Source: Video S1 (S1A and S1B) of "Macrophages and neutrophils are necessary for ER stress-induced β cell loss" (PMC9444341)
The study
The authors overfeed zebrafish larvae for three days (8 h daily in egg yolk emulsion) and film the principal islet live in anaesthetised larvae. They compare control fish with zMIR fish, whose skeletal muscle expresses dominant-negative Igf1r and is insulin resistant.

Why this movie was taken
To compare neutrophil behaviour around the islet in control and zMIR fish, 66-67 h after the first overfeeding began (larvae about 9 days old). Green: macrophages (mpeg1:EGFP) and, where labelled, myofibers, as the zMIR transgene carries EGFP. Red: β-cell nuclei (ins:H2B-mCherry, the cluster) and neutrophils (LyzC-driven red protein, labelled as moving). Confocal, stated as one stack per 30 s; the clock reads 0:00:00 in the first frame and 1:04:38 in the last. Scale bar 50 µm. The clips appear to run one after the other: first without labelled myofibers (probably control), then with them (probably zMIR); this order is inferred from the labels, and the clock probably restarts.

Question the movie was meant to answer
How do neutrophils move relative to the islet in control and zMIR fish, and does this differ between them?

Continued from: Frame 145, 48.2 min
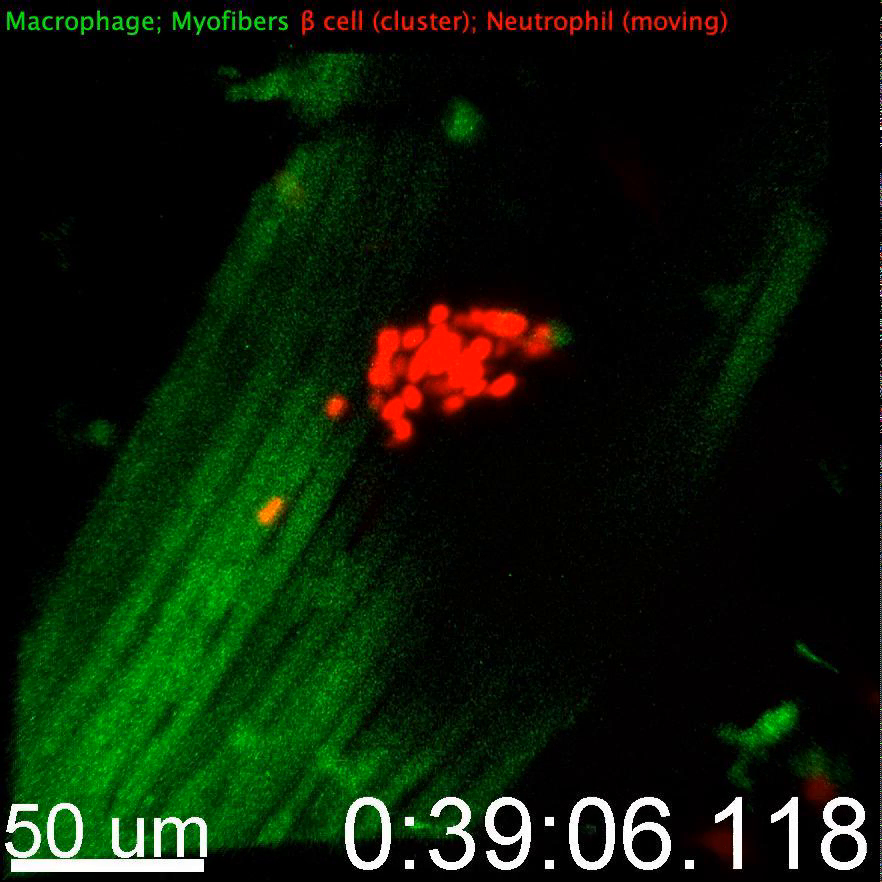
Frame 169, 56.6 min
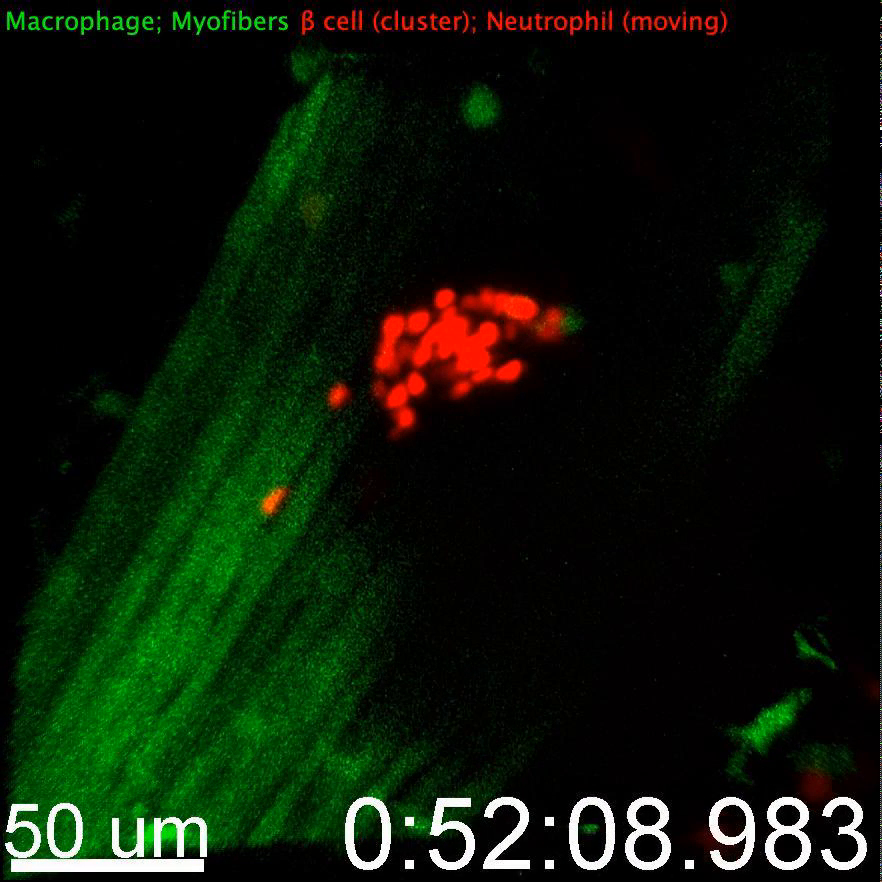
The neutrophil-like cell that skirted the muscle's edge now turns toward the β cells but stops well short of them. Measured against the drifting islet, it closes from about 43 to 30 µm between 39 and 46 min on the clock, roughly 2 µm/min. It then stalls and slips back slightly, ending about 33 µm away at 52 min. A turn, slowdown and partial reversal fit wandering patrol better than sustained chemotaxis, though a weak cue cannot be excluded. Its dim signal in both channels keeps its identity uncertain, and its fading could mean deeper crawling or a focal shift, since some muscle fades too.

Faster neutrophil traffic has nearly stopped, with only a few brief appearances. Streaks about 15-25 µm long slip past the islet at 44-46 min, within roughly 7-12 µm of its far edge and along the earlier route, and a faint spot shows about 40 µm away at 48 min. Slower circulation under anaesthesia, or vessels drifting out of the imaged depth, could explain the lull. No neutrophil visibly settles at the islet.

The islet-edge macrophage and both outlying nuclei still travel with the islet. The distant macrophages only reshape their processes. The EGFP spread near the muscle's upper end leaves view as myofibers shift in, so tissue movement probably contributes to it.

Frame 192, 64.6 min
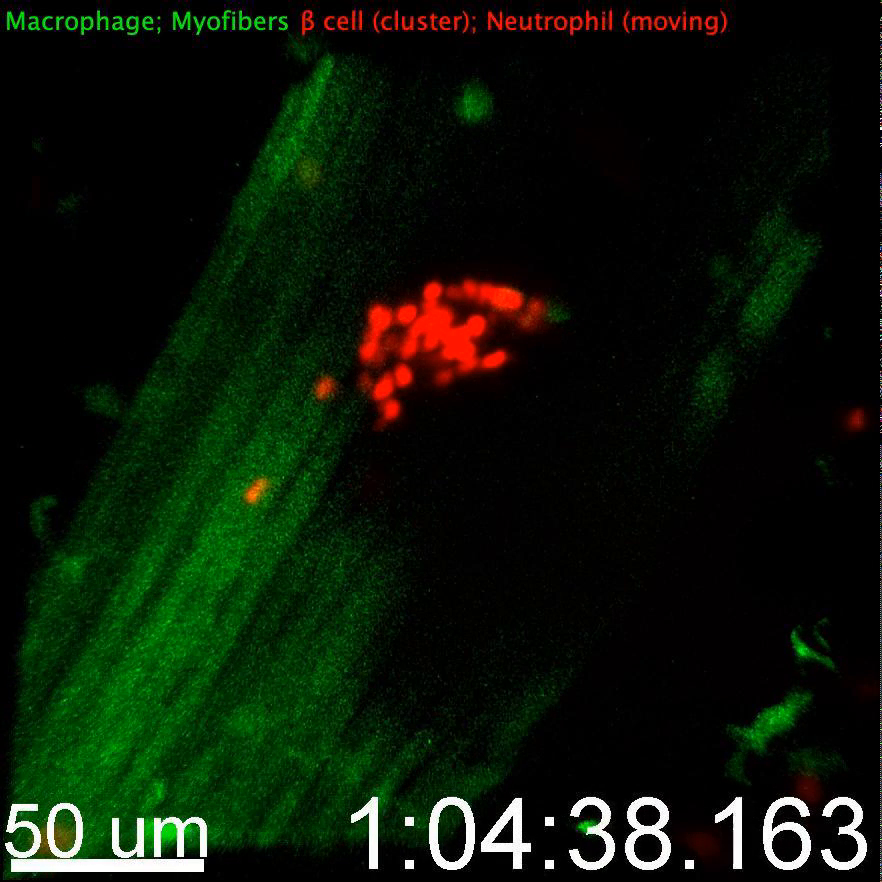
The zMIR clip ends with the wandering neutrophil-like cell backing away from the β cells, so its earlier approach looks more like patrol than homing. Relative to the islet, it moves along the muscle at nearly 2 µm/min until 54 min on the clock, then at only about 0.5 µm/min, ending roughly 37 µm away. It stays dim and round, with signal in both channels, so a slow LyzC-expressing macrophage remains possible.

Two brighter neutrophil-like cells still pass close to the islet: a stretched one about 25 µm long, some 14 µm from its edge at 60 min, and a compact one about 8 µm away at 62 min. Each is gone by the next stack, half a minute later, so neither is retained. Others stay far off: one appears from about 58 min beyond the islet's far side, roughly 85 µm away, and barely moves.

Both outlying β-cell nuclei and the islet-edge macrophage still travel with the islet. A curved macrophage appears beyond the muscle.

Over this hour, the zMIR fish showed busier traffic and more frequent close passes than the control, mostly in the first 39 min, but no neutrophils visibly settling at the islet. One fish per condition cannot tie that difference to insulin-resistant muscle.

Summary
Β cells release insulin to clear nutrients from the blood, and overfeeding plus insulin-resistant muscle should increase their load. If that stress produced attractants, neutrophils should come closer or stay longer. In the control (clock 0-64 min), one neutrophil crawled in past a macrophage to about 50 µm from the islet at 13 min, turned and left by 17 min. Fainter cells rounded the islet at about 20 µm (2-4 and 17-20 min), and one lay 6-8 µm from its edge at 45 min only. In the zMIR fish, brief appearances were far more frequent, about 28 in each of the first two 13 min periods, then 13, 3 and 4. Streaks and round cells repeatedly passed within about 15 µm of the islet, from 1 to 62 min. One dim cell wandered along the muscle throughout, came within about 30 µm at 46 min, then backed off to about 37 µm. Macrophages mostly held position while reshaping, one at the zMIR islet's edge throughout. The main β-cell cluster stayed intact in both fish.

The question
The movie answers this partly. In both fish, neutrophil-like cells pass through and none visibly settles at the islet. The control clip shows stacks 65 s apart and the zMIR clip 33 s apart, so busier traffic must be judged at equal sampling. Using every second zMIR stack still gives 32-44 brief appearances against 11 in the control, or 11-13 against 1 within 30 µm of the islet. Allowing for the control's dimmer signal raises its total to 18. The excess falls mainly in the first 39 min; afterwards the fish look similar. Closest approach is less distinctive, since a control cell also came within 6-8 µm. Appearances are not separate cells, depth is flattened, and neutrophils share a channel with β-cell nuclei. With one fish per condition, the difference in traffic is suggestive only.

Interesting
1. Much zMIR traffic may be neutrophils in blood. Streaks 15-40 µm long reuse one line beside the islet, each for one stack, and zebrafish islets are richly vascularised (PMC6401103). I am fairly confident, but no vessel is labelled. An endothelial marker and faster imaging would test this and show whether the late decline is slower circulation or a depth shift.

2. Each fish has two β-cell nuclei outside the main islet, keeping nearly constant spacing for an hour. They might be newly formed β cells, since overfeeding induces β-cell neogenesis in other zebrafish work, or ordinary scattered ones. I am fairly confident they are β cells, but unsure of their origin. Insulin staining, duct-lineage tracing and normally fed controls would test this.

3. One mpeg1-positive cell stays at the zMIR islet's edge throughout, its EGFP outlining a few outer β-cell nuclei. It could be a resident macrophage sampling β cells. Residence for this hour is likely, but contact and function are unknown. Higher-resolution 3D imaging, longer filming and macrophage depletion would help.

4. The slow zMIR wanderer has signal in both channels even beyond the muscle. It could be a macrophage with LyzC activity, one that engulfed a neutrophil, or overlapping cells. My confidence is low. Separate fluorophores for neutrophils and β cells, z-resolved tracking and photoconversion would distinguish these.

